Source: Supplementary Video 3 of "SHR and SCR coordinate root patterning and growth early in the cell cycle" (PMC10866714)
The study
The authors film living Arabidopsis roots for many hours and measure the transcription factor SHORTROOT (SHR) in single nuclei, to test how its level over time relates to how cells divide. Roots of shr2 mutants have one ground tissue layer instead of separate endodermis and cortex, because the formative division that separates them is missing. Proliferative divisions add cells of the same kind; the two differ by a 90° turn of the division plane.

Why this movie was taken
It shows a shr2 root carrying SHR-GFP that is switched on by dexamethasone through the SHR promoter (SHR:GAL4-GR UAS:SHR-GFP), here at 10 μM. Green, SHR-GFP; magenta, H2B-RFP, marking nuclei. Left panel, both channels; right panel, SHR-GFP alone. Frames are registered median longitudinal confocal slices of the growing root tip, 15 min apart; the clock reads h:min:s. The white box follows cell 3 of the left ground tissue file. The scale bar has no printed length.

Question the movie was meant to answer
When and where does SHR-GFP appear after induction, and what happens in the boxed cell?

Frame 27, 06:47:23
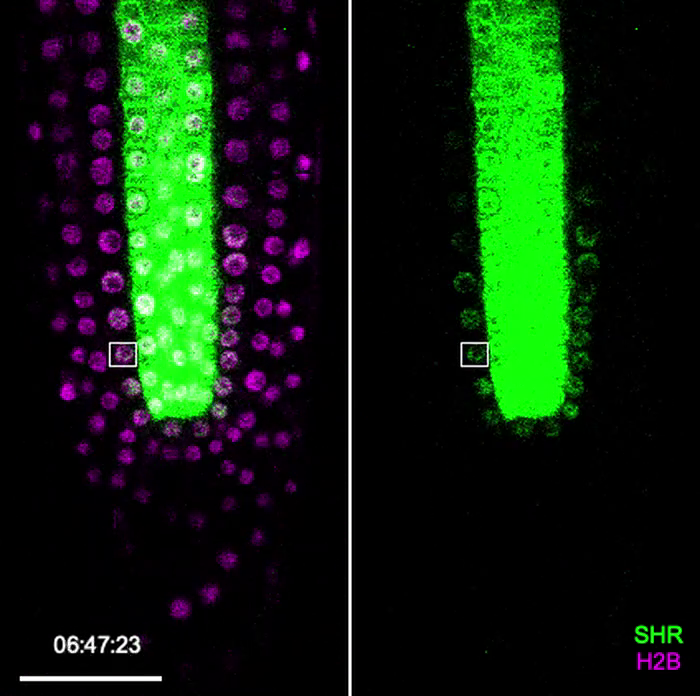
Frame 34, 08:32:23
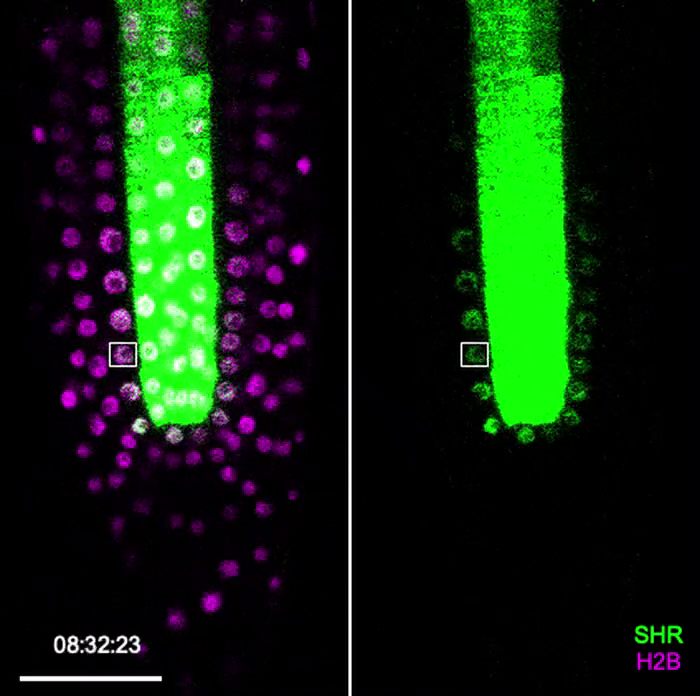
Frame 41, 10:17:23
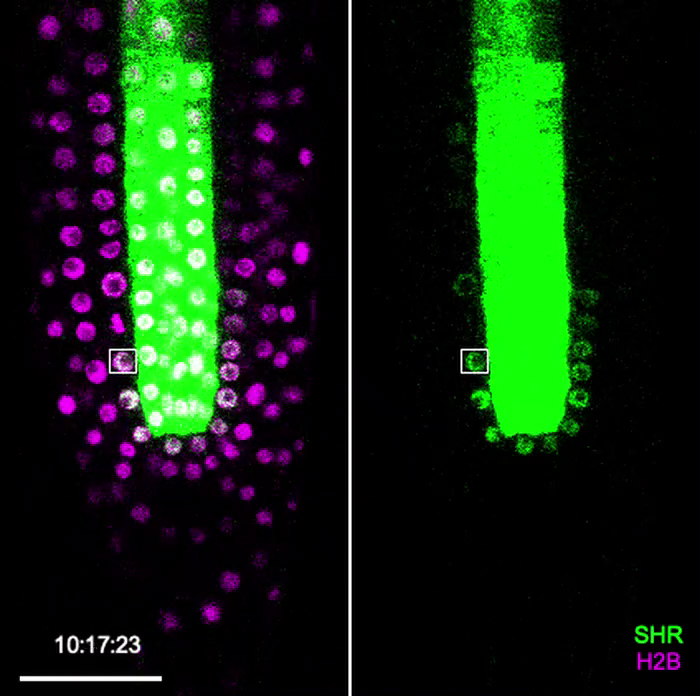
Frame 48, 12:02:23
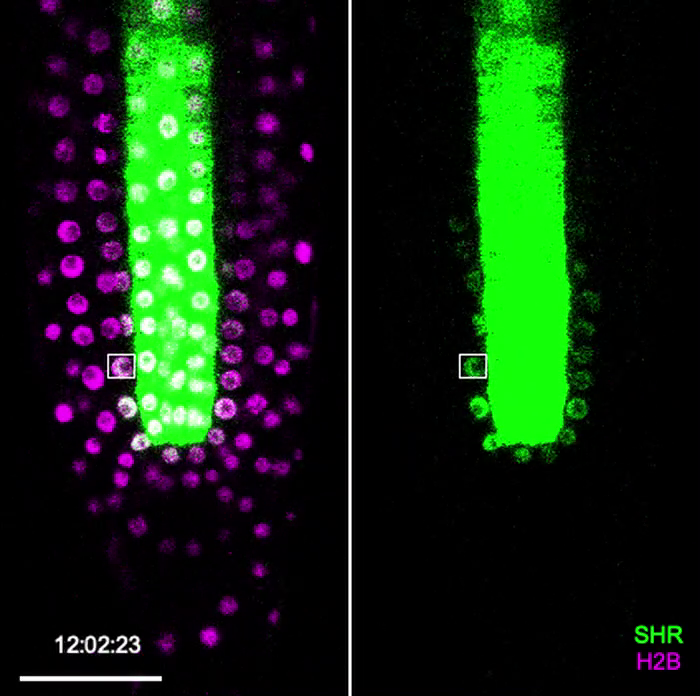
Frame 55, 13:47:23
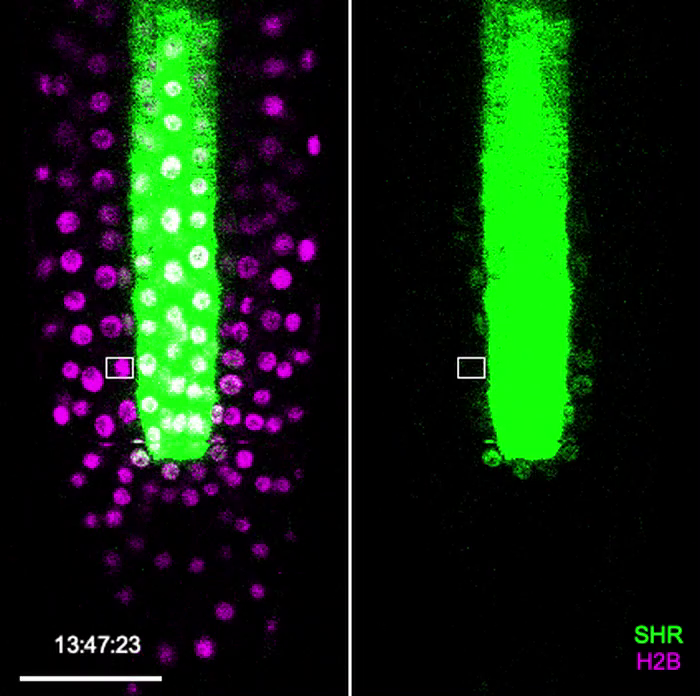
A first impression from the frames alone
Cells with very faint SHR divide formatively while a cell with stronger SHR divides proliferatively. Seen: near 10:02 a left-file cell with weak but visible SHR separates its chromosomes along the root axis. Several left-file cells with fainter SHR then separate theirs radially between 10:47 and 12:17. The boxed cell, with one of the stronger rings in its file, has still not divided at 13:47. Inference: a low SHR threshold, crossed in a particular part of the cell cycle, may set the plane, rather than peak or final level. The proliferative cell may have passed that window before SHR arrived.

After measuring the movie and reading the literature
SHR amount alone does not predict division direction
In one root, 3 of 11 layer-forming cells had held less SHORTROOT than the single cell that divided the other way, 8 held as much or more, and the protein arrived earlier before mitosis in 9 or 10 of the 11, which agrees with what the source paper already concludes.

SHORTROOT (SHR) made in the stele moves into the single mutant ground-tissue layer and turns the division plane from across the file (proliferative) to along it (formative). The first reader reported that very faint SHR goes with formative and stronger SHR with proliferative division, and inferred that timing rather than amount decides.

Limits first. The timing idea needs a cell-cycle marker, several proliferative cells and raw 3D intensities; this movie offers none. Nuclear area, the one proxy I could try, did not separate the proliferative cell from F1 and F2.

The divisions are real. Cell P parts its chromosomes along the root axis at 10:02. Eleven cells part theirs radially, six in the left file and five in the right.

The comparison of levels is half right. Three of 11 formative cells (U1, U2, U4) peaked below P; eight peaked at its level or above, including the two just below it. Those two look empty when they divide because nuclear SHR falls at mitosis, as Extended Data Fig. 1a shows. The boxed cell is entering mitosis in the last frame.

So amount does not sort the cells. Timing does better: P's SHR rose 4.5-4.75 h before mitosis at most thresholds, and 9 of 11 formative cells crossed earlier at all ten thresholds tried. U4 is borderline, RU1's margin is two to four frames, and U2 goes against it: its SHR appeared only 2.25-3 h before a radial division, although its H2B was well visible and both neighbours were SHR-positive. P is thus second latest of 12, a rank that chance gives easily. This movie is consistent with an early window and cannot establish one; cause and mechanism are untested here.

One other movie repeats the low-dose case in one cell: a small, passing SHR pulse, then a radial split about nine hours after the peak, although its legend says proliferatively.

This is the source paper's own conclusion. It reports that low transient SHR early in the cell cycle suffices, that proliferative cells had probably passed the window, and that synchronising at G1/S or G2/M shifts formative first divisions to 94% or 20%. It mentions and plots occasional proliferative divisions before formative ones, and Extended Data Fig. 7 shows mixed outcomes in untreated files. What is left is U2, one cell, most simply explained by SHR below the display floor or by the paper's misclassified minority. I give a late-sensitive cell about 7%.

Data limits: compressed 8-bit display values, unknown gamma, single slices, one root.

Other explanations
1. Peak or final SHR sets the plane. Against: formative cells on both sides of P (3 below, 8 level or above). About 5%.
2. Display floor or focus hides SHR in U2 and U4. For: early H2B is dimmer in U1-U4 (55-78 against 121, f1-12). Against for U2: over f19-30 its H2B (94-117) is close to P's (122-126) while SHR stays 0.3-0.9 and neighbours U1 and U3 read 13-16. It would explain the exception, not P. About 10%.
3. Chance: one proliferative cell among 12, with sporadic failure to re-orient or another factor (SCR, CYCD6) limiting. Not testable; SCR is not imaged. The paper shows CYCD6 absent before proliferative divisions (Extended Data Fig. 2b). About 12%.
4. Misread planes in faint shootward cells, tilted in z. Against: inner daughters visible beside U1, U3, U4 and, faintly, U2. About 3%, higher for U2 alone.
5. Stele glow as false SHR: inter-nuclear background removed and adjacent nuclei differ. Possible only for U4's weakest values.

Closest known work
PMC10866714 (source paper; main text opened) is the nearest: same conclusion, on hundreds of cells with synchronisation. Left as new here: only single-cell measurements in this root, and the one late-SHR exception U2.
PMC3841101 (SCR-RBR in the quiescent centre; opened by keyword, no match): quiescence, not SHR timing against plane.
PMC7768756 (BAM1/2 and SHR-dependent formative divisions; opened by keyword, only a reference-list hit): inputs needed for division, not timing.
PMC9942845 (GRAS factors and division planes in moss; opening only) and PMC6446972 (week-long root division imaging; opening only): related, not the same result.

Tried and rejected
- Fainter SHR means formative: against it in 8 of 11 formative cells.
- Nuclear area as cell-cycle clock: came out against a simple reading (F1 and F2 as large as P), and is corrupted by display jumps and by the drawn box.
- First tracking and outer background: tracks drifted after division and stele glow remained; replaced.
- Ratio onset above 0.06 in a check put U4 at 'never', but at 5.5 h in a check: U4 depends on method and is reported as borderline.
- My first draft said the right file gave no useful comparison. Corrected: five right-file formative cells are now counted. R_a's SHR dips to about 3 units at f26-30 and recovers before its division, so a continuous signal is not seen there.
- R_c and R_d had not visibly divided by f55, c2 neither; all left out of counts.
- Videos 1 and 2 as replicates: too small or projected.

